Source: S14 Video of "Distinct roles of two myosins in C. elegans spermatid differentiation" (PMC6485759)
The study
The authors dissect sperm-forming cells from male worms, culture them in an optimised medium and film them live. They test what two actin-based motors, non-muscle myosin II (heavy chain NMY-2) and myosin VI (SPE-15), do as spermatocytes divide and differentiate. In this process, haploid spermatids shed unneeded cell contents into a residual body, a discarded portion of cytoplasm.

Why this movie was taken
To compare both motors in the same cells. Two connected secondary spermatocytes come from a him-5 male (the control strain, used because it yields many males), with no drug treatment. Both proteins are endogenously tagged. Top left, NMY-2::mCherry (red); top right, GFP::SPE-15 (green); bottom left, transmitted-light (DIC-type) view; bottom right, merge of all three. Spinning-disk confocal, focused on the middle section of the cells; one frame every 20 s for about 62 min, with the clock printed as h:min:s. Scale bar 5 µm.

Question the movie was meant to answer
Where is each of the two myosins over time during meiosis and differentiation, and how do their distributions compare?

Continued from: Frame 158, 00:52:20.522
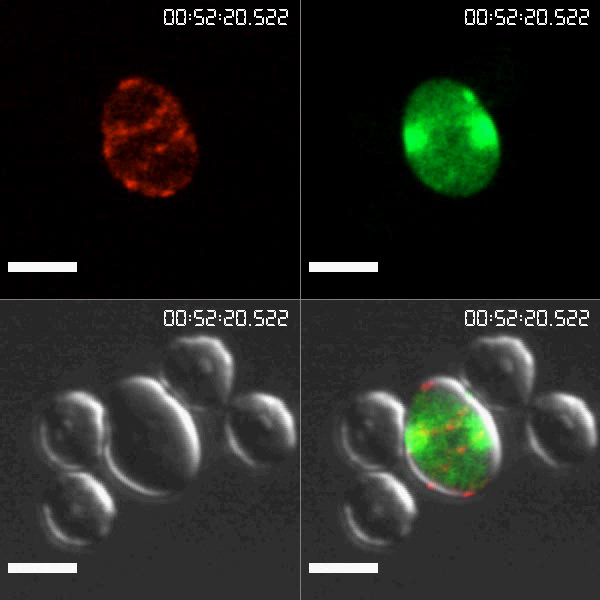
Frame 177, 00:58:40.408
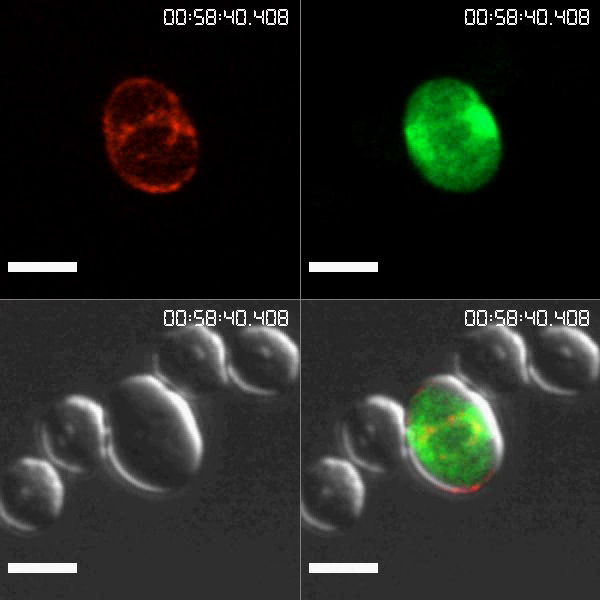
The spermatids are now loosely linked rather than held in place. From about 54:20 the two that had left the residual body swing around their upper neighbours, both moving most within about two minutes. The lower right one travels about 5 µm and ends up against the upper right spermatid, whose drawn-out point rounds up. The lower left one opens a gap of about 1 µm from its neighbour at 54:40 and closes it again by 55:00. This fits an elastic tether, or adhesion, but because both cells move in the same minutes, flow in the dish probably supplies some of the movement. Both upper spermatids still touch the residual body.

SPE-15's left cap weakens and spreads into the cytoplasm, and the upper right spot disappears while its spermatid stays close. The right-hand pool persists, so anchoring is being lost unevenly.

NMY-2's free-end foci even out into a more continuous rim, strongest at the lower end. Its interior strings break into spots by 55:20, then form an arch that meets both SPE-15 regions at its ends, so the avoidance I described is only partial. The residual body hardly changes shape, suggesting this rearrangement is not driving strong contraction.

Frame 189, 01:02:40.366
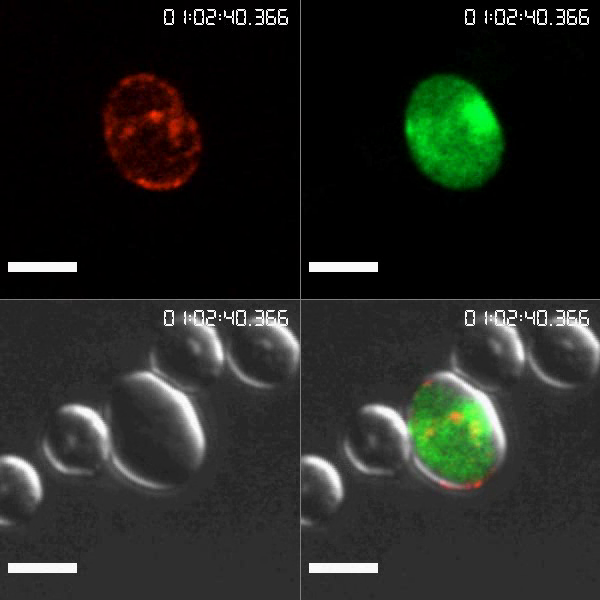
The spermatids are now only loosely linked, while the residual body has reached a nearly steady shape. The farthest left spermatid drifts about 1.5 µm away from its neighbour and opens a clear gap, so the link I inferred from its swing has given way, stretched or was only weak adhesion. The neighbour rounds up, and the small irregularities at its contact with the residual body smooth out by 1:01:20. It still touches the body, so its release remains unproven.

SPE-15's left cap persists until about 1:00:40, then fades to a faint spot at the edge as the cytoplasm becomes more even. Its anchor there is probably nearly gone, whereas the right-hand pool persists.

NMY-2's arch breaks into a bright central focus and side patches, while a patchy rim remains. The rim dips inward at the right-hand SPE-15 pool, so both motors end up in the discarded compartment but stay differently arranged: NMY-2 at the cortex and in interior clusters, SPE-15 mainly cytoplasmic with one lasting pool.

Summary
Two linked secondary spermatocytes pass through meiosis II and shed four spermatids from a shared residual body. NMY-2 first marks the sister junction while SPE-15 is cytoplasmic. SPE-15 builds a cortical rim gradually, distinct by 6:40-8:20, NMY-2 patches follow by 9:40, and NMY-2-lined furrows ingress from 10:20 to 12:20. The furrows do not cut through. Mostly after 14:40 they flatten, and the central cytoplasm becomes two residual bodies with a spermatid budding from each side. SPE-15 spans the spermatid boundaries by 18:40, while NMY-2 lines the residual-body cortex and neck edges. The necks narrow to about 2 µm by 25:20, perhaps helped by NMY-2, and both motors stay on the discarded side. By 28:20 the spermatids show almost no signal from either motor. The bridge between the residual bodies widens from about 1.5 µm at 21:40 to 3 µm at 28:20-30:00, then faster to 4.5 µm by 34:20, and the merged body rounds into an ovoid. Two spermatids move off at about 46:20-47:40 and 51:20-52:20; release of the upper two remains unproven.

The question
The movie answers the localisation question clearly for one optical section of one pair, with distributions that are mostly complementary. NMY-2 is at the junction at 0:00, in the furrows at 13:40, then on the residual-body cortex, neck edges and bridge sides (18:40-28:20). SPE-15 shifts from cytoplasm to cortical rim, to inward sides of the lobes (13:40), to plates across the spermatid boundaries (18:40), then to caps and residual-body cytoplasm (28:20-43:00), whose signal keeps rising as the caps disperse. Overlap is limited, mainly at boundary corners, neck edges, the upper left neck at 21:20-23:00 and the left cap. Both motors are discarded. Companion him-5 cells show the same sequence for each motor alone. Ring or plate geometry is inferred here; in a companion movie SPE-15 fills a disc at each boundary but only a ring survives detergent. Function is not tested: in this study's nmy-2 mutant movie, spermatids still bud, though irregularly.

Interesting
1. Meiosis II furrows ingress, then flatten into residual-body cortex (13:40-16:20). The cell may turn a cleavage apparatus into a budding one by redistributing NMY-2 activity. The regression is clear; whether the ring relaxes or the cortex actively spreads is uncertain. Imaging active RhoA, anillin and spindle midzone markers, with timed myosin inhibition, would test this.

2. The bridge between sister residual bodies widens slowly while NMY-2 flanks it, then faster once the focus on one side disappears at about 30:40, with NMY-2 still on the other side. NMY-2 may restrain an incomplete meiosis I bridge against tension that would widen it. The merging is clear and occurs in companion cells too, but cause is a moderate guess. Laser-cutting one focus, or following a photoactivated dye across the bridge earlier, would test tension and continuity.

3. SPE-15 caps stay compact for many minutes in the merged cytoplasm and disperse unevenly (34:20-1:02:40), while NMY-2 forms interior strings and an arch. The lower left cap fades before its spermatid leaves, but the lower right spermatid leaves a bright pool behind, so cap loss is not required for release. Caps may be anchored on actin left at former necks. Persistence is clear, anchoring probable. FRAP, an actin reporter, late latrunculin and z-stacks would test it and show whether the arch is internal.

